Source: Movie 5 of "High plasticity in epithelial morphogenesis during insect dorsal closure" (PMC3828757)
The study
Late in embryogenesis the flanks of an insect embryo extend to the dorsal midline and replace the extraembryonic tissue covering the yolk (dorsal closure). Tribolium castaneum normally has two such tissues, the serosa and the amnion. The authors film closure in wild type and after parental RNAi against Tc-zen1, already known to remove serosal identity and leave the amnion as the only extraembryonic tissue.

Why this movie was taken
It is the lateral overview of a Tc-zen1 RNAi embryo, to set beside wild type. A transgenic line expresses GFP in all nuclei (grey); amniotic nuclei are faint compared with the closely packed epidermal nuclei. The vitelline membrane is autofluorescent. Single panel, anterior left, dorsal up. Each frame is a maximum-intensity projection (5 µm steps, 40 µm stack), every 8 min at 25°C; the clock runs from 0 to 416 min. Scale bar 100 µm.

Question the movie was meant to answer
Without a serosa, how do the extraembryonic tissue, yolk and embryo change shape and position over time, and does the back close?

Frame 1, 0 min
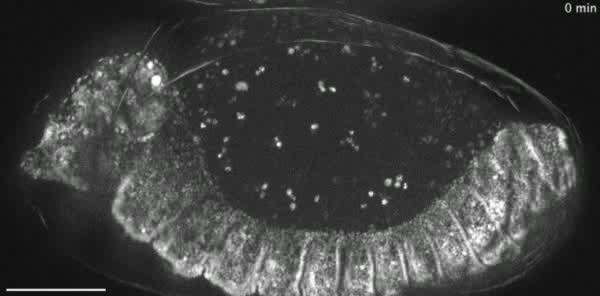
The Tribolium embryo is a germband wrapped around the ventral side of its yolk, and its back is still open. The segmented epidermis, with closely packed GFP-positive nuclei and deep grooves between segments, runs from the large head, along the ventral side and up around the posterior pole. Its flanks end in a smooth, concave margin well short of the dorsal midline.

Above that margin the yolk must be covered by extraembryonic epithelium. In wild type, serosa and amnion join, rupture and withdraw dorsally; the serosa contracts, folds into a dorsal organ and sinks into the yolk while the flanks advance. Here Tc-zen1 RNAi should have removed serosal identity, so the amnion is the only cover, attached directly to the epidermal edge. Its sparse, faint nuclei are barely resolved, mostly near the head and the posterior flank. The brighter scattered and clustered spots over the yolk are probably yolk nuclei, though a projection cannot establish their depth.

The movie therefore tests whether amnion and epidermis can reshape the yolk and close the back without serosal contraction. At this starting point the yolk is broadly exposed between head and abdomen, and no dorsal organ is evident. A single frame cannot show whether the amnion is already under tension.

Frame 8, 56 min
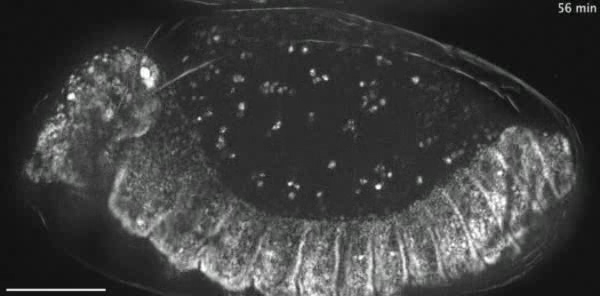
The embryo's side begins a slow dorsal movement in which epidermis and yolk travel together. The mid-abdominal epidermal margin rises about 10 µm over 56 min as a smooth front, with its intersegmental grooves. Epidermis 40–55 µm below the margin rises about 5–9 µm, so most of the advance is already displacement of the body wall, with some dorsoventral lengthening near its edge. The margin moves much less at the thorax and toward the abdominal tip.

Most yolk nuclei also shift dorsally, by roughly 8–18 µm, near the flank and higher up alike. Such shared movement suits the body wall lifting the yolk or a slight roll of the embryo, and neither can be excluded. The nuclei stay dispersed and no dorsal organ forms. A narrow dark gap now separates the posterior yolk surface from the vitelline membrane, so the amnion and yolk may be starting to draw away from the eggshell there; tension cannot be read from such faint nuclei.

The head tilts slightly forward and the cleft behind it becomes clearer. Very bright bodies cluster at its dorsal rear, and another lies on its front from 8 min; they may be dying cells or phagocytes.

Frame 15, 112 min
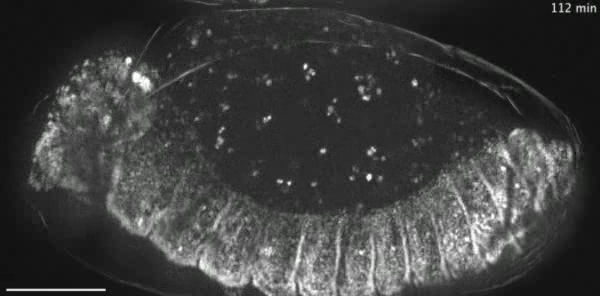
The flanks keep creeping dorsally, while the upper yolk starts to shift toward the head. The mid-abdominal epidermal margin gains about 5–8 µm and the posterior flank about 10 µm, with lower flank epidermis following by somewhat less, so displacement with gentle elongation continues.

Yolk nuclei now move differently by level: those near the flank rise by about 8 µm on average, whereas many in the upper, anterior yolk travel 10–20 µm headward. Over the posterior yolk, the dark gap beneath the vitelline membrane enlarges, and by 112 min its front edge has moved headward to a place well in front of the abdominal tip. The amnion-covered yolk surface is therefore sinking away from the shell from behind, leaving a fuller, raised yolk region in front. Amniotic contraction or redistribution of the yolk could do this; the faint amniotic nuclei do not separate the two. No dorsal organ forms.

The upper head moves about 7 µm forward and 5 µm ventrally, probably the start of a forward tilt. Its dorsal bright bodies shift position, and the one on its front fades at about 104–112 min.

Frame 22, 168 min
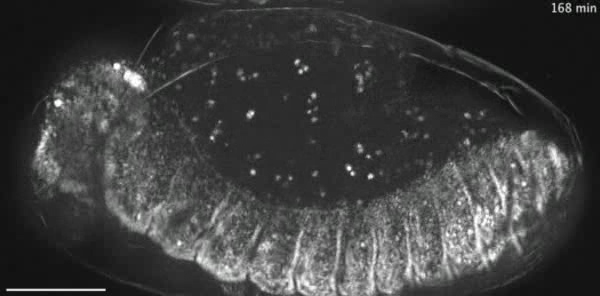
The amnion-covered yolk is becoming an anterior bulge with a crease behind it, while the flanks keep their slow advance. The front of the dark gap beneath the vitelline membrane moves headward by about 20 µm, and the yolk's posterior face above it steepens. Other Tc-zen1 RNAi embryos show a diagnostic amniotic crease during mid-withdrawal [PMC4786423], and this is probably the same structure. The amnion is therefore likely withdrawing and reshaping the yolk, though its contraction is not resolved.

Upper yolk nuclei move with the bulge, several drifting 15–25 µm toward the head, while some near the flank barely move and a few near the posterior margin drift tailward. This unequal motion argues against rolling alone. No compact dorsal organ is visible.

The mid-abdominal epidermal margin gains about 6–9 µm, slightly more along the posterior flank, and the abdominal tip loses its rounded dorsal bulge as it shifts slightly toward the posterior pole. The compact body on the front of the head, lost at 104–112 min, returns by 120 min and persists, so its fading was more likely movement out of focus than breakdown.

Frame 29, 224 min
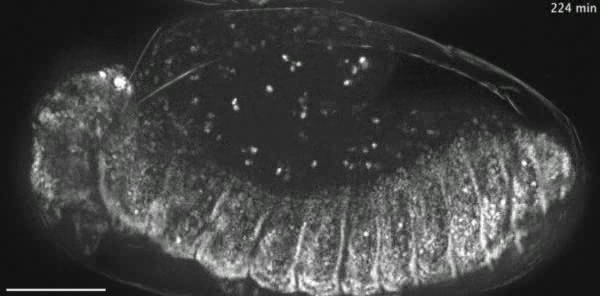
Closure picks up while the amniotic bulge and crease become sharply defined. The mid-abdominal flank epidermis advances roughly 10 µm, much of it in the final step, and the posterior flank rises about 16–19 µm with its intersegmental grooves, so the yolk opening narrows from behind.

Above it, the bulge's posterior face retreats another 25–30 µm toward the head, widening the space between the posterior yolk surface and the vitelline membrane. Upper yolk nuclei travel headward with it, by up to about 20 µm, while posterior ones near the margin rise and drift slightly tailward. The amnion could be drawing the yolk forward as it withdraws, or yolk pushed up by the flank could be collecting in front; probably both contribute. The faint, sparse nuclei above the posterior margin could be amniotic but show no sudden contraction.

The body also changes posture: the head tips forward and ventrally by about 10–15 µm, and the abdominal tip extends slightly toward the posterior pole. This bending or lengthening may add to the posterior margin's rise. The body on the front of the head becomes diffuse and dims at 224 min.

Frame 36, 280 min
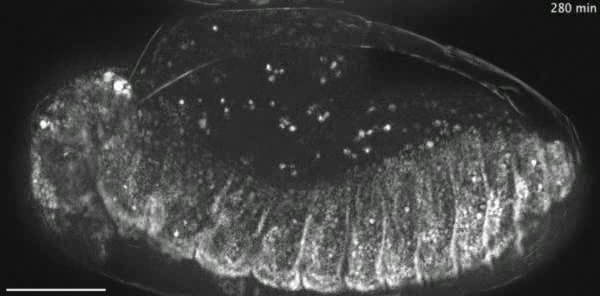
The bulge keeps migrating toward the head while the flank rises behind it. Its posterior face moves forward by about 25–30 µm, and upper yolk nuclei go with it, mostly about 10 µm headward. Posterior yolk nuclei move tailward and dorsally instead. The yolk is therefore being divided between an anterior bulge and a lower posterior surface, with opposed flow on either side of the crease, which simple rolling would not give.

The posterior half of the abdominal margin advances about 14–16 µm and the mid-abdomen about 8 µm, so the concave edge flattens from behind. Epidermis 55 µm below the margin rises nearly as much, more uniformly than before, so the wall moves as a sheet with little stretching. It also shifts tailward by 4–10 µm. Faint, small nuclei just above the posterior margin share this drift; tissue attached to the epidermis should do so, which suits the amnion. No dorsal organ forms.

The abdominal tip and the top of the head sink slightly. The compact body on the front of the head reappears in nearly the same place by 232 min, so its second dimming again fits movement out of focus.

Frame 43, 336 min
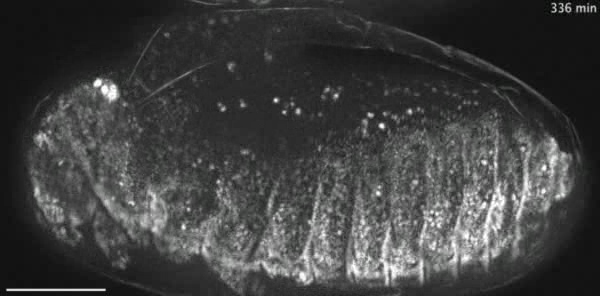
The bulge's headward migration doubles in speed and closure accelerates with it. The bulge's posterior face moves about 55 µm toward the head, leaving a widening space over the posterior yolk; the nuclei beneath this face travel with it, up to 40 µm or more, and fade. Closer to the flank, yolk nuclei rise dorsally and tailward. The yolk is thus being gathered into a shrinking anterior bulge. Amniotic contraction is a likely driver, but displacement by the rising flanks would also contribute.

The mid-abdominal epidermal margin advances roughly 30 µm, mostly after 296 min, and its concavity becomes a shallower slope toward the thorax. Epidermis 40–55 µm lower rises about 23–28 µm, so most of the advance is displacement of the whole body wall. Small nuclei form increasingly regular rows along the posterior margin and rise with it, making an amniotic identity more plausible.

The ventral wall of the thorax lifts away from the eggshell and appendages emerge in the space beneath, while the head tips farther forward and ventrally. This is probably the beginning of ventral flexure of the body, though some rolling could add to it. No dorsal organ forms.

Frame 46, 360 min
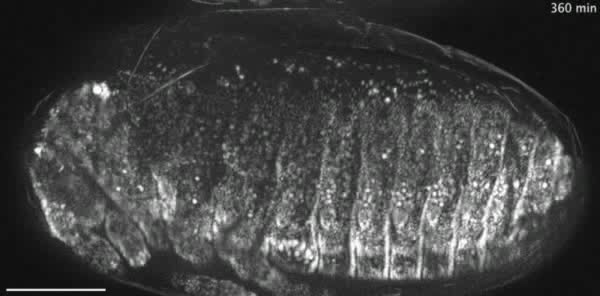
The bulge collapses as the flanks surge. Its posterior edge advances to just behind the head and becomes indistinct by 360 min; the yolk and faint nuclei that filled the raised region dim and disappear from it. The bulge has therefore been lowered out of the imaged layer, probably as its amnion and yolk sink between the closing flanks.

At the same time the mid-abdominal margin rises about 40 µm in 24 min, more than twice the previous pace, and the posterior margin about 20–30 µm. The thorax and anterior abdomen, which had lagged beside the bulge, catch up most, so the concave opening becomes a narrow dorsal strip. Epidermis halfway down the flank climbs almost as far as the margin, so the wall is mostly carried as a sheet. Remaining yolk nuclei and the small, probably amniotic nuclei beyond the margin now rise together dorsally.

The ventral wall of the thorax and anterior abdomen also lifts, and legs and a bright row of cells come into view; body bending is thus part of the movement, with some roll possible. Release of the bulge may let the flanks advance, or the flanks may squeeze it inward. No compact dorsal organ or midline fusion is visible.

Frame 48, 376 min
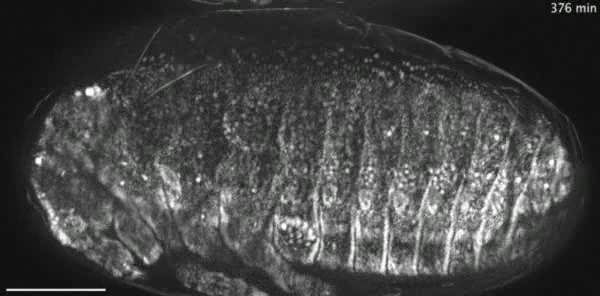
The flank sweeps over nearly all the yolk still in view, keeping the pace it reached in the previous interval. Mid-abdominal flank markers rise about 25–28 µm in 16 min, somewhat more before 368 min than after. The thoracic and anterior abdominal epidermis now reaches the dorsal outline, hiding most yolk nuclei there, and the raised anterior bulge is no longer distinguishable. Only a thin band of nuclei remains along the posterior dorsal edge; its small, aligned members are probably amniotic. No compact dorsal organ is visible, and the midline lies out of view, so fusion cannot be judged.

The bright row of ventral cells noted at 360 min proves to be the edge of a rounded cluster of large nuclei in the first abdominal segment, probably a pleuropodium, a glandular appendage. It rises about 20 µm, and the ventral edge of the anterior abdomen about 12 µm. Because this ventral edge itself lifts, bending of the body is involved; flank stretching or some rolling could account for the remaining gradient. The oval rings and large-nucleus groups repeated in the abdominal segments, possibly tracheal openings and oenocytes, rise without breaking formation, confirming transport as a sheet.

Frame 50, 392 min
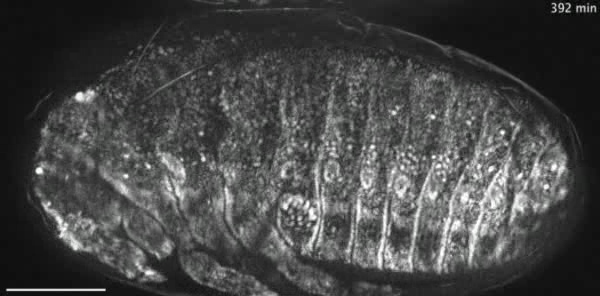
The flank keeps moving dorsally as a coherent sheet, and its packed epidermal nuclei now reach the posterior dorsal outline, where the strip of yolk and probable amniotic nuclei has almost gone from view. Mid-abdominal markers and the possible tracheal rings rise about 25 µm in 16 min, nearly the rate of the previous interval.

The probable pleuropodium rises about 20 µm and the ventral edge of the anterior abdomen about 12 µm, widening the space in which the legs lie. The body wall is therefore lifted ventrally as well as drawn dorsally, as ventral flexure would do. Its flank also outpaces its ventral edge, which may reflect dorsoventral lengthening, some rolling, or both, possibly with pull from hidden dorsal tissue. Markers near the abdominal tip rise only a few micrometres, while the head tips forward and ventrally, so the bending is concentrated in the thorax and anterior abdomen.

Behind the head, scattered nuclei emerge along a rising dorsal outline, where the bulge had been. They may be thoracic epidermis or remaining amniotic nuclei. No compact dorsal organ is visible. The lateral yolk is covered, but midline closure remains unproven.

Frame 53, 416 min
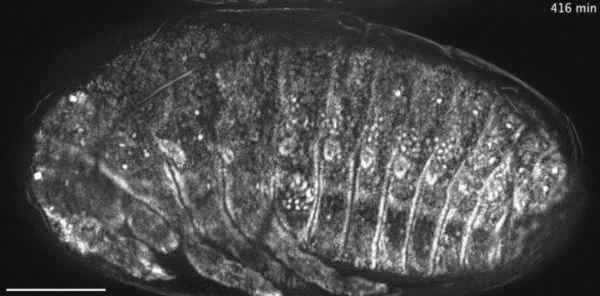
The embryo keeps shifting its body wall dorsally, but at about half the previous speed: mid-abdominal epidermal markers rise about 22 µm in 24 min, compared with 25 µm in the previous 16, and most quickly between 400 and 408 min. The probable tracheal rings and the large-nucleus groups just above them keep pace, so the upper flank barely stretches. The probable pleuropodium rises slightly less, about 18 µm, and the anterior abdomen's ventral edge about 12 µm. The legs lie in a broad space beneath the lifted thorax and anterior abdomen, and the head settles forward and ventrally while the abdominal tip hardly moves; the body has become ventrally flexed, with some rolling still possible.

Behind the head, the scattered nuclei now form a denser, fine-grained cover along a still higher dorsal outline. This resembles epidermis, though amnion cannot be excluded.

By the movie's end, epidermis covers the lateral yolk and the bulge without a visible compact dorsal organ, so serosal contraction is probably not essential for this advance. An amniotic dorsal organ is known to form in Tc-zen1 RNAi embryos [PMC4786423], but it would lie beyond this view. Midline fusion cannot be confirmed from this side.

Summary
Dorsal closure couples the epidermal flanks to the tissue covering the yolk. In this Tc-zen1 RNAi embryo that cover should be amnion alone, joined to the epidermal edge. At 0 min the yolk lay broadly open behind the head. Until about 224 min the flank crept dorsally at 5–15 µm per 56 min, faster posteriorly, mostly as displacement of the whole body wall with some lengthening near its edge. Meanwhile the posterior yolk surface sank away from the eggshell. From about 112 min a crease in the amniotic cover marked the back of an anterior yolk bulge, whose posterior face migrated headward at about 0.4–0.5 µm/min and then, after 280 min, at about 1 µm/min. Upper yolk nuclei travelled with it. From about 296 min the flanks accelerated; between 336 and 360 min the bulge collapsed, the mid-abdominal margin rose about 40 µm and the lagging thorax caught up. This pace held until 392 min, by which time epidermis hid the lateral yolk, then halved. The head tipped ventrally throughout most of the film, and after 280 min the ventral wall of the thorax and anterior abdomen lifted off the shell: the body flexed ventrally. Amniotic contraction may have driven these changes, but was never resolved.

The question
The movie answers most of this. Without serosal identity, the amnion-covered yolk does not condense into a compact, visible serosal disc as in the wild-type film. It forms a bulge that moves headward (about 112–336 min) and is lowered from view (336–360 min). The yolk opening narrows from behind, becomes a dorsal strip (360–376 min) and disappears laterally (392–416 min), while the embryo flexes ventrally. Serosal contraction is therefore probably dispensable for covering the yolk. In other Tc-zen1 RNAi embryos the amnion withdraws slowly, ruffling into folds without the apical constriction seen in serosa [PMC4786423]. Midline fusion lies out of view here; a companion dorsal film of the same treatment shows the flanks meeting. Flexure and some rolling may exaggerate the lateral advance.

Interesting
First, the yolk divides at the crease: upper nuclei move headward with the bulge while posterior ones drift tailward and dorsally, most clearly at 224–336 min. I am confident of the bulge's migration and the opposed movement, and unsure whether amniotic contraction or displaced yolk drives them. Tracking amniotic and yolk nuclei in three dimensions with a myosin reporter, and cutting the amnion in front of or behind the crease, would test this.

Second, the flank surge coincides with the bulge's collapse, and the thorax beside it catches up most. Either the bulge obstructs closure until its amnion sinks, or the flanks squeeze it inward. Ventral flexure begins at about the same time and could also contribute. Light-sheet imaging of both flanks, with laser cuts before and during the surge, would separate these.

Third, the first abdominal segment carries a cluster of large nuclei, probably a pleuropodium. Locust pleuropodial gland cells become polyploid [PMC6966819]; whether these do is a guess, and DNA quantification with a pleuropodial marker would test it.

